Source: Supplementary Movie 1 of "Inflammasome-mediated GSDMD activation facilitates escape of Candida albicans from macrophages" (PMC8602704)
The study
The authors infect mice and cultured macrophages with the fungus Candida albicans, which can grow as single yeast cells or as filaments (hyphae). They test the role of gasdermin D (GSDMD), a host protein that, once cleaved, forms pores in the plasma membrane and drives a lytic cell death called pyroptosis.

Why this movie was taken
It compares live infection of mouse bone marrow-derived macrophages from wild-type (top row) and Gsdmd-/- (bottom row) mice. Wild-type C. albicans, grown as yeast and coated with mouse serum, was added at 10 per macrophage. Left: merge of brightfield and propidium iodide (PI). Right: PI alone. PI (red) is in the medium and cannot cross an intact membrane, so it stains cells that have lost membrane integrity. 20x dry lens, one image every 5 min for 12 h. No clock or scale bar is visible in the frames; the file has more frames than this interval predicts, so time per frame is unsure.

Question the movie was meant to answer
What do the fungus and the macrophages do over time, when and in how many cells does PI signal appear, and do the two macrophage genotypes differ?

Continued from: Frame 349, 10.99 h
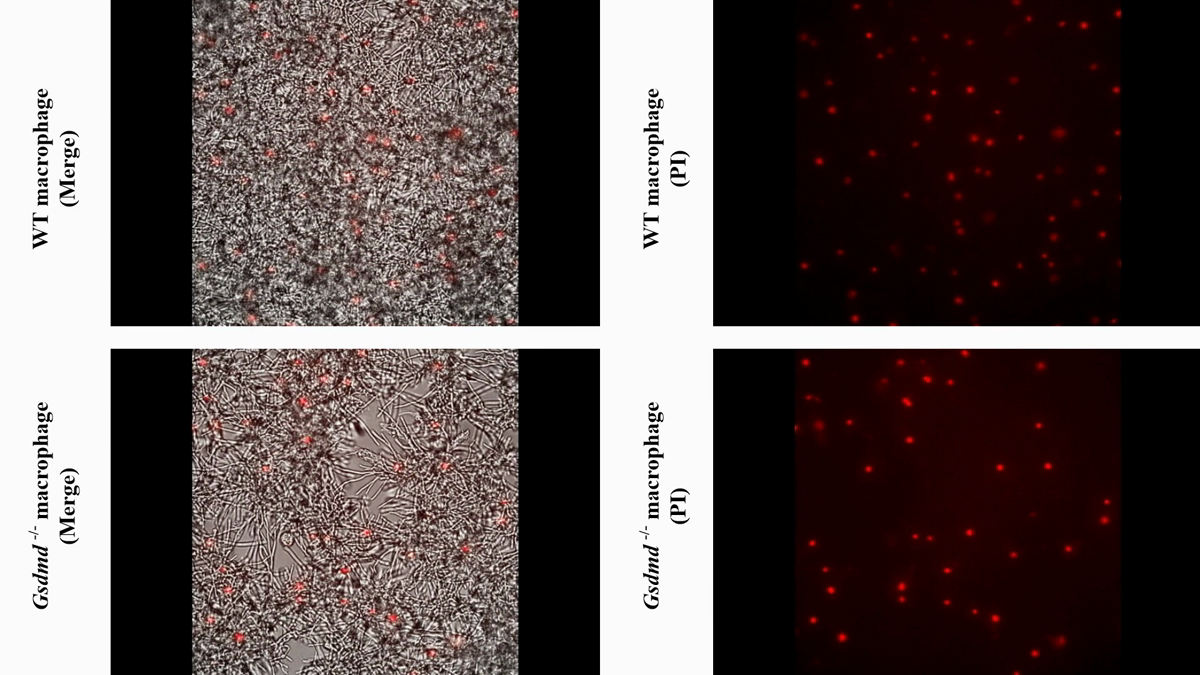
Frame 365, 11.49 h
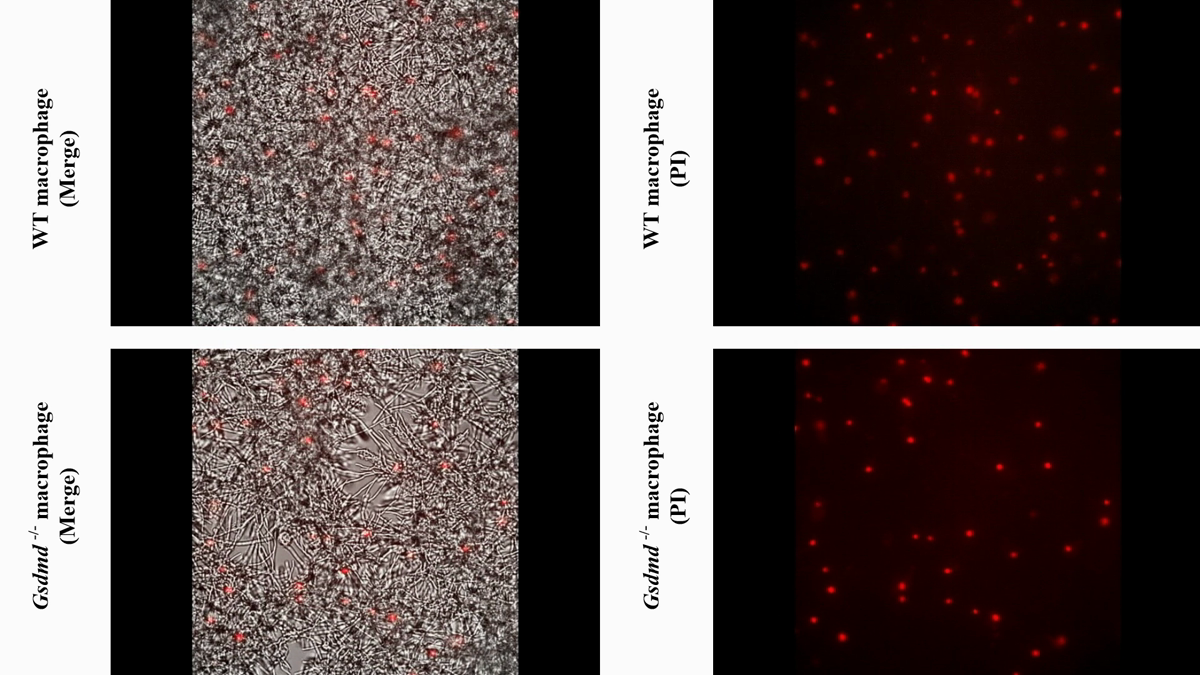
Single macrophages are still losing membrane integrity in both genotypes as hyphae close the last open spaces. In wild-type, PI appears against an already positive cell near the upper centre, first as a slight extension at about 11.3 h and then as a second, hazy spot by 11.49 h. This is probably a hidden neighbour starting to leak, though the older nucleus breaking up could look similar.

In Gsdmd-/-, the broad haze at lower right condenses into a more compact spot, confirming the leak I suspected at 10.99 h. A new signal near the left edge, first faint at about 11.2 h, brightens steadily and brings the count to about 41, against about 70 in wild-type. A diffuse upper-left signal dims, probably because the dead cell's nucleic acids are dispersing or hyphae are moving it out of focus, rather than through resealing.

Knockout filaments further narrow the central and lower clearings. This still fits slower lysis without GSDMD, with fungal damage the likely alternative killer.

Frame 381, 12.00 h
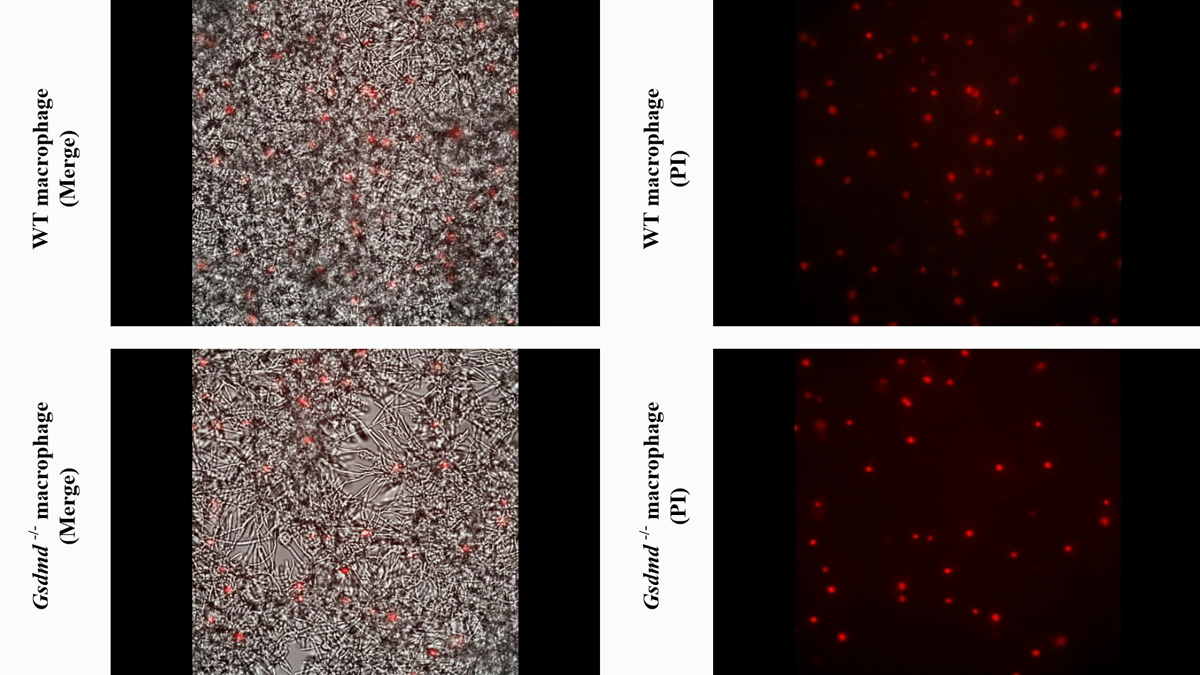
The record of the infection has effectively ended: both fields now hold their last images, wild-type unchanged since 11.49 h and Gsdmd-/- since about 11.56 h, after one further image. The steady counts, about 70 wild-type and 41 knockout PI-positive cells, and the fixed filaments therefore show neither a pause in lysis nor a halt in growth. In that one last knockout image, the left-edge macrophage brightens further, as PI continues to gather on its nucleic acids. The second wild-type signal near the upper centre was last caught without clearly condensing, so I still cannot tell a newly leaking neighbour from an older nucleus breaking up.

Across the movie, both populations took up yeast and met hyphae, yet wild-type macrophages lost membrane integrity sooner and in greater numbers, which fits GSDMD pores accelerating lysis. Continued knockout deaths show another route, probably hyphal or candidalysin damage. With one field each, denser wild-type hyphae and hidden survivors, neither the size of the protection nor whether GSDMD pores aided fungal escape can be settled here.

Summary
Wild-type and *Gsdmd*-/- macrophages begin with sealed membranes among serum-coated yeast (0.00 h). Between about 0.9 and 1.5 h both genotypes gather most yeast, and *Candida* switches to hyphae. Macrophages then lose membrane integrity one by one: PI enters as a haze, sometimes with smooth pale balloons, then usually concentrates in a nuclear-sized spot. PI-positive cells number about 27 wild-type and 10 or 11 knockout at 3.00 h, just over 50 and 22 at 5.40 h, and 70 and 38 at 9.51 h; wild-type then stays near 70 while the knockout reaches about 41.

From other work, inflammasome-activated caspase-1 cleaves GSDMD into pores that can cause lysis, while hyphae and candidalysin damage membranes directly, so killing is described as early pyroptosis followed by hyphal damage (PMC6189146). Both routes probably operate in wild-type, and a GSDMD-independent one in the knockout. The opening image is held for about 0.7 h and the last for about 0.4 h, so label times run ahead early; at 5 min per image, the sequence covers about 11.5 h.

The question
The movie answers partly. Both genotypes take up yeast and meet hyphae. PI-positive cells appear in greater numbers in wild-type: about 2.5-fold more at 3.00 and 5.40 h, falling to about 1.7-fold at the end. *Gsdmd* loss therefore appears to reduce or delay lysis without preventing it, and the narrowing ratio favours delay. Many spread knockout survivors at 5.40 h support real protection. The size of the effect stays unsettled, because each genotype has one field, total macrophages were not counted and hyphae hide late survivors. PI shows lost integrity, not pyroptosis specifically: balloons resembling pyroptotic swelling (PMC5682879) are conspicuous in wild-type, but smaller ones occur in the knockout. The movie cannot show whether GSDMD pores aid fungal escape.

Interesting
First, hyphae cover the knockout field about 2 h later, but the two fields are equally covered at 3.00 h, when wild-type already has 2.5 times as many PI-positive cells. The lysis gap thus comes before the hyphal gap, which argues against slower fungal growth as its first cause. Survivors may restrain filaments, or GSDMD pores may aid escape. In the paper's companion movie, knockout macrophages with candidalysin-null fungus show one PI-positive cell at the end against three with wild-type fungus, in very small fields; this hints that candidalysin drives the second route. Measure hyphal length and PI entry across replicate wells with such strains.

Second, one knockout macrophage furrows at 1.29 h, merges back into one cell by 2.30 h, later rounds again and flattens by 5.94 h without PI entry. Failed division is common in *Candida*-infected macrophages (PMC3430961), but no hypha is visible across this pair. I am confident of the shape changes, less of the cause. Image F-actin, chromatin and caspase-1 reporters together in infected and uninfected cells.

Third, the round knockout macrophage left of centre gains a PI spot at about 8.3 h, then loses it between about 9.5 and 10.6 h while its body remains and neighbouring spots stay bright. DNA degradation or loss is likelier than resealing; confidence is moderate. Track a histone reporter with a second impermeant dye added later, using z-stacks.

